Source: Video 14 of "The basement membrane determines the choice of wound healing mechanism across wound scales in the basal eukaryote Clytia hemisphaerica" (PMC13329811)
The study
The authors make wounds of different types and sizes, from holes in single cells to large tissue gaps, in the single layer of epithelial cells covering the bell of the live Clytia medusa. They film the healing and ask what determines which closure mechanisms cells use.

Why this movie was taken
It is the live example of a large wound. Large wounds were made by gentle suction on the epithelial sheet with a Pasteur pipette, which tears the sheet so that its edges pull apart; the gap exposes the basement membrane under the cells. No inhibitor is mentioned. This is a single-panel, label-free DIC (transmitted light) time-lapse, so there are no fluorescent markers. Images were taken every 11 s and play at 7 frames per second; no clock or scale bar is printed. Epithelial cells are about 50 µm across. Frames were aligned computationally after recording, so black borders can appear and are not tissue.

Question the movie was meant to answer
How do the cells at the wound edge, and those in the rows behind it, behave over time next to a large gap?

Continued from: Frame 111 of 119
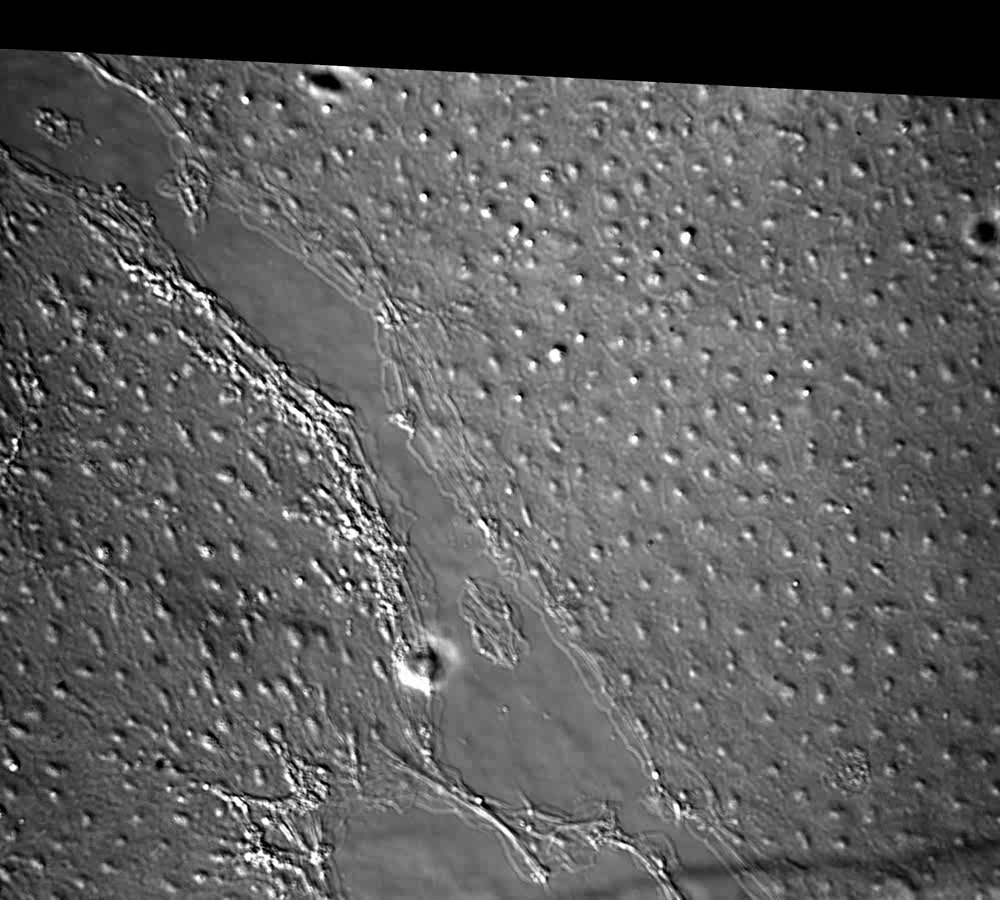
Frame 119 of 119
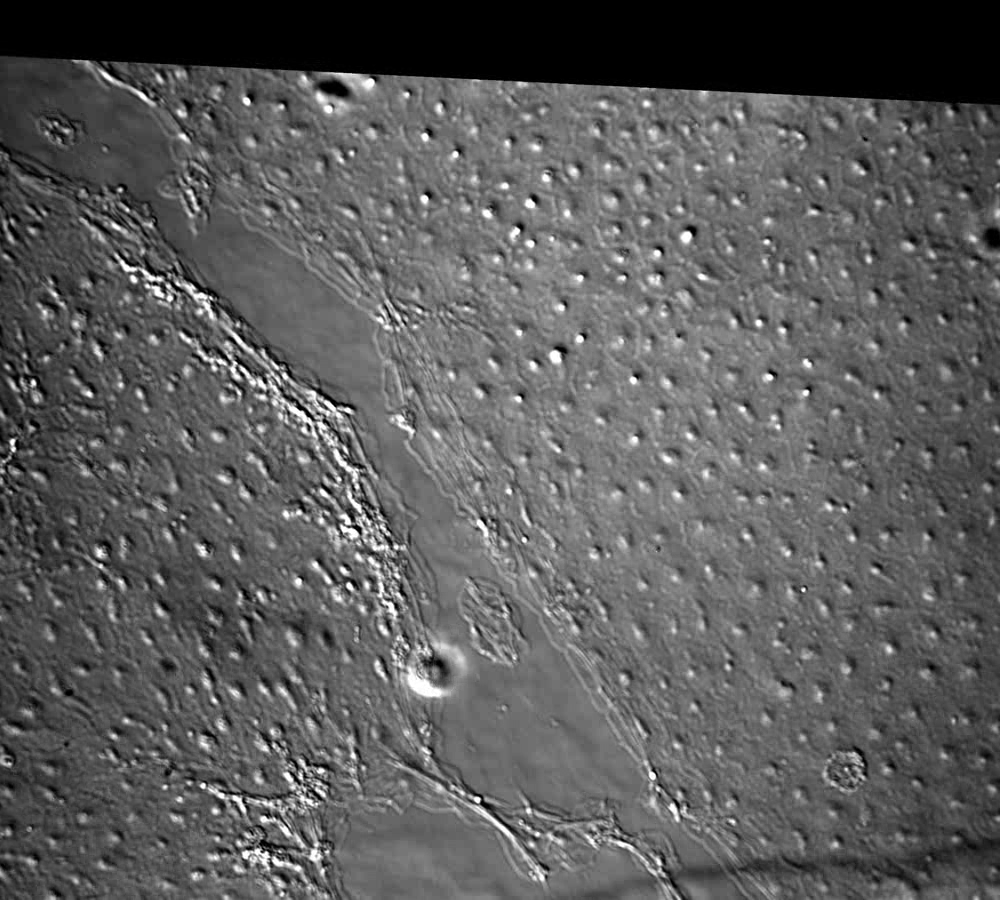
The marginal cells make no resolvable gain over these last 88 s. Their lamellae stay spread on the matrix without retracting, so the front has slowed to a near halt rather than pulled back. Refractile spots many rows back also keep their positions and neighbours, and the curved lines behind the front persist.

The granular patch far behind the margin becomes a round, sharply bounded body about one cell wide, probably a damaged cell rounding up. Surrounding spots do not converge on it, so extrusion is not shown.

After about 22 minutes the gap is roughly half its starting width and still open. Marginal lamellae of the smoother margin advanced two to two and a half cell widths, and the ridged margin up to about one. Rows at least six deep moved with each margin and kept their order. Behind the smoother margin movement fell with depth, so that sheet stretched toward the gap; behind the ridged margin near and far rows moved almost equally. This supports collective crawling, with lines behind the front hinting that followers crawl too, but it cannot exclude that they are only pulled, or that actin cables contribute.

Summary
The Clytia exumbrellar epithelium closes this large tear mainly by marginal cells spreading lamellae over bare basement membrane, with many attached rows coming along. Lamellae already fringe the gap in the first frame, and the smoother margin advances from the start at roughly 6-7 µm per minute. It holds close to that pace for about 11 min, slows, and nearly stops over the last few minutes. By 21.6 min it has advanced two to two and a half cell widths (100-130 µm), and refractile spots (probably nuclei) about six rows back have moved roughly one. The piled-up opposite margin moves too, at about half that speed or less, with spots near and far behind it moving almost equally. A strong bell flex at 2.5-3.5 min and weaker ones near 6.5, 7.5-8.5, 14.5 and 16 min strain matrix and cells together, then largely reverse without tearing the sheet. Stranded clumps are met and taken in. The gap narrows to about half its width but stays open. The molecular machinery is inferred, since nothing is labelled.

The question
The movie answers largely. Marginal cells keep broad, scalloped lamellae on the matrix and crawl side by side, without an obvious single leader (frames 1, 14, 33, 61, 76). Rows behind move the same way and keep their order; behind the smoother margin they move less with depth, so that sheet stretches toward the gap. Near a large gap, closure is collective migration, not just spreading of the first row. Lines behind the front (frames 76-119) suggest that submarginal cells also extend lamellae, but DIC does not establish whether followers crawl, are pulled through junctions, or both, and it cannot exclude actin cables. Small shifts during flexes (frames 14-19, 40-46, 78-81) must be discounted. Final closure is not shown; in the paper's low-magnification large wound (Movie S15), lamellipodia meet across the gap and contraction follows.

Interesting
1. Curved lines parallel to the edge multiply behind the smoother margin. They appear where the sheet has stretched toward the gap or kept its length, not shortened, so compression folds are unlikely, and several have the length of single-cell fronts. They are probably lamellae of following cells beneath their neighbours; confidence is moderate. Cryptic lamellipodia have been proposed in Clytia from actin at submarginal cell edges (PMC10620158). Similar lines appear behind both margins in Movie S15. Mosaic LifeAct labelling with confocal sections would test this.

2. Stranded fragments rejoin the sheet. A tongue of the ridged margin meets an island at about 2 min and the link becomes a taut cord; the smoother margin touches the branched clump by about 8 min. Isolated islands in Clytia spread but do not migrate (PMC5735930), so they may help by bridging the gap. Contact is fairly certain; junction formation is not. Junction markers, or ablation of islands, would test this.

3. The two sheets deform differently. The smoother one is drawn out toward the gap, by about 10-20% over the first rows, whereas the ridged one moves nearly as a block. Perhaps the ridged sheet recoiled and has slack, or its rows all crawl. The asymmetry is clear, its cause unknown. Measuring recoil after laser cuts on both sides would separate these.

